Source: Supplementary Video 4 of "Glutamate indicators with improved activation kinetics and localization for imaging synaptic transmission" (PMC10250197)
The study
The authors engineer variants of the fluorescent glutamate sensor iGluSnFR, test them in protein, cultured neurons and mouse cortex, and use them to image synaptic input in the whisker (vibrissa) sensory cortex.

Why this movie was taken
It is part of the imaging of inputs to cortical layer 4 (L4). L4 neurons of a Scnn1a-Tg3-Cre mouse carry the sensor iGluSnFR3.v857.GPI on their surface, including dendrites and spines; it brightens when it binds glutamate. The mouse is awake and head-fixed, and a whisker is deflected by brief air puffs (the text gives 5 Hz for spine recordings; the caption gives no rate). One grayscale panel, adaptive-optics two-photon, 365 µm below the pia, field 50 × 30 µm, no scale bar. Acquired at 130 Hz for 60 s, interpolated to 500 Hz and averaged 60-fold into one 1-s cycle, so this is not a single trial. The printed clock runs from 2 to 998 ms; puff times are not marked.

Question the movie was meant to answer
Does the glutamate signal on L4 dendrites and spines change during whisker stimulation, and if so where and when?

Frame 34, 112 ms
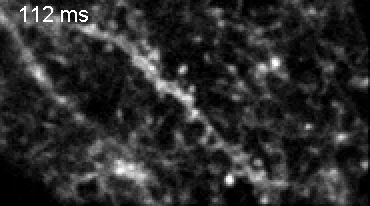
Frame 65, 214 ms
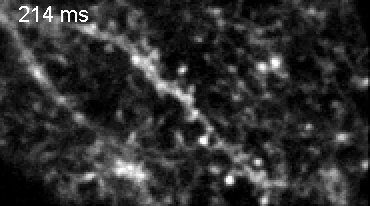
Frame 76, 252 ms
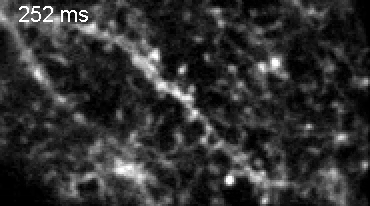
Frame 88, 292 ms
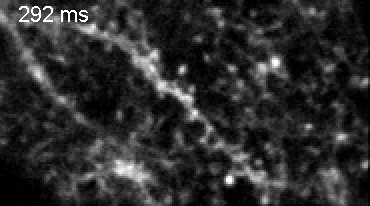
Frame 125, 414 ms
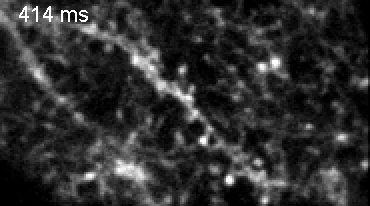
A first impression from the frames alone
One spot dims after each volley, then climbs slowly for about 80 ms before the next volley arrives. Frames, from the notes' frame-by-frame reading: this spot falls after the volley and makes about half its total rise between about 112 and 198 ms, before the early spines brighten. The climb recurs in every cycle and runs from about 914 ms to the end. Most responding sites are flat then. Inference: this is the reverse of an evoked response. An axon with ongoing release may be silenced by puff-evoked inhibition and recover; rebound firing may supply it; or, more speculatively, input may become entrained to or anticipate a regular 200 ms rhythm. A fixed-interval average cannot separate recovery from anticipation.

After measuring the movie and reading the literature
One dendrite spot brightens before each whisker puff
On a dendrite in mouse whisker cortex, one micrometre-sized spot (1 of 30 responding sites) brightens with each whisker puff, dims below its pre-puff level, then slowly brightens again for about 90 ms before the next puff, while the other sites stay level or keep fading.

What cannot be tested comes first. There is no unstimulated baseline, no omitted puff, no red channel, no single trial and no whisker trace, so inhibition, rebound and anticipation are all inferences. What is seen is a single site in a single averaged movie.

At that site, on the thick stretch of the oblique dendrite, glutamate signal peaks at 19 ms on the clock together with the early spines, falls below its pre-puff level to a trough at 95-110 ms, and climbs 14-21% before the next puff in all five cycles. About half of the total rise (0.47-0.62) comes before the evoked response. The first reader's description holds, with two corrections: the dip follows an evoked peak, and other sites are level or still fading. Among 30 responsive sites this is the only one that climbs in every cycle; 16 fall in every cycle. Among 76 bright sites it is again the only one.

It is not noise: the mean climb is 26.7 grey against at most 5.5 elsewhere. It is confined to about 6 pixels. Lateral movement is at most about 0.04 pixel after allowing for an estimator that under-reads by half, and shift, defocus and gain fitted on the neighbouring dendrite predict -1.2 grey against 27.6 seen. A focus change touching only a separate small object at this place is not excluded. No bouton in Supplementary Video 3 behaves this way (0 of 18).

I favour ongoing input that the puff briefly drives, then interrupts, and that returns (about 50%). A release estimate gives this order for decay constants from 13 to 50 ms, with a gap of 67-103 ms, but it depends on an assumed floor. Against it, the mean ramp has no plateau, the trough may be the true floor, and published awake recordings show excitatory cells still depolarised on average 30-100 ms after touch. A broad late or whisker-return input is the main rival (about 28%). Anticipation (about 7%) is not excluded, but one cycle levels off and curvature changes sign between cycles.

The source paper holds this site as a red dot beside ROI 2 in the lag map of Fig. 6g. Rebuilding the map gives a 27-30 ms lead; flattening the climb cuts it to 10 ms, while clipping the evoked bump leaves 33 ms. So a lead in that map need not mean an earlier evoked response. The passages I read neither trace nor discuss it. What remains as new is modest: the waveform of one site, and what its lag colour means.

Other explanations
(1) A broad late, rebound or whisker-return input at about 110-200 ms running into the next cycle (about 28%). For: small step at 120-135 ms in the mean; spine peak lags in Fig. 6l reach about 130 ms. Against: no discrete late peak, variable shape. Untested: no whisker trace. (2) Entrained or anticipatory input (about 7%). For: mean rises up to the puff without plateau. Against: curvature positive in 3 cycles and negative in 2, one cycle levels off, 1 site of 30. Untestable at a fixed interval. (3) Focus, motion, interpolation or bleed-through (about 8%). Against: predicted -1.2 versus 27.6 grey; confined spot; late neighbour has the opposite slope; one acquired frame is 7.7 ms. A z-shift of a separate small object above or below the dendrite is not excluded. (4) Local pH, uptake or other non-release sensor change (about 7%): untested.

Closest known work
Nearest: PMC10250197 (opened), the same recording; same spot, shown as a leading dot in Fig. 6g. New: its waveform (evoked peak, dip, pre-puff climb), its being 1 of 30, and that the climb makes most of the lead. PMC12904790 (opened, passages): iGluSnFR4, same air-puff method in L4 thalamocortical boutons; passages report rapid time-locked responses, no ramp; axons, not dendrites. PMC6449164 (opened, passages): 20 ms puffs at about 4 Hz, anaesthetised barrel cortex, larger spiking responses to time-shifted puffs; rhythm sensitivity, no pre-stimulus ramp in the passages. PMC10263341 (opened, passages): awake barrel cortex; PV cells respond fast and strongly, touch responses depressed at intervals under 80 ms; but excitatory cells stay depolarised on average at 30-100 ms after touch, which does not favour general silencing. PMC11978071 (opened, passages): awake VPM/POm; POm air-puff responses depend on interval. PMC6741023, PMC6674406: not available. Post-excitatory inhibition in barrel cortex is established knowledge, not checked in an opened primary paper.

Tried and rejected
Second candidate at (108,48): climb +10.4, +16.1, +1.0, +10.2, -3.1; dropped as inconsistent. Curve shape: linear, quadratic, saturating rmse 2.34, 2.30, 2.34, so it cannot choose recovery or anticipation. Registration control: small shifts under-read by about half, so the motion limit was relaxed to about 0.04 px. Earlier statements withdrawn: that the release estimate shows 'exactly' silence (it depends on tau and floor), and that the supplement had no match. The climb was absent from the bouton movie, where the same measure detects falling slopes.

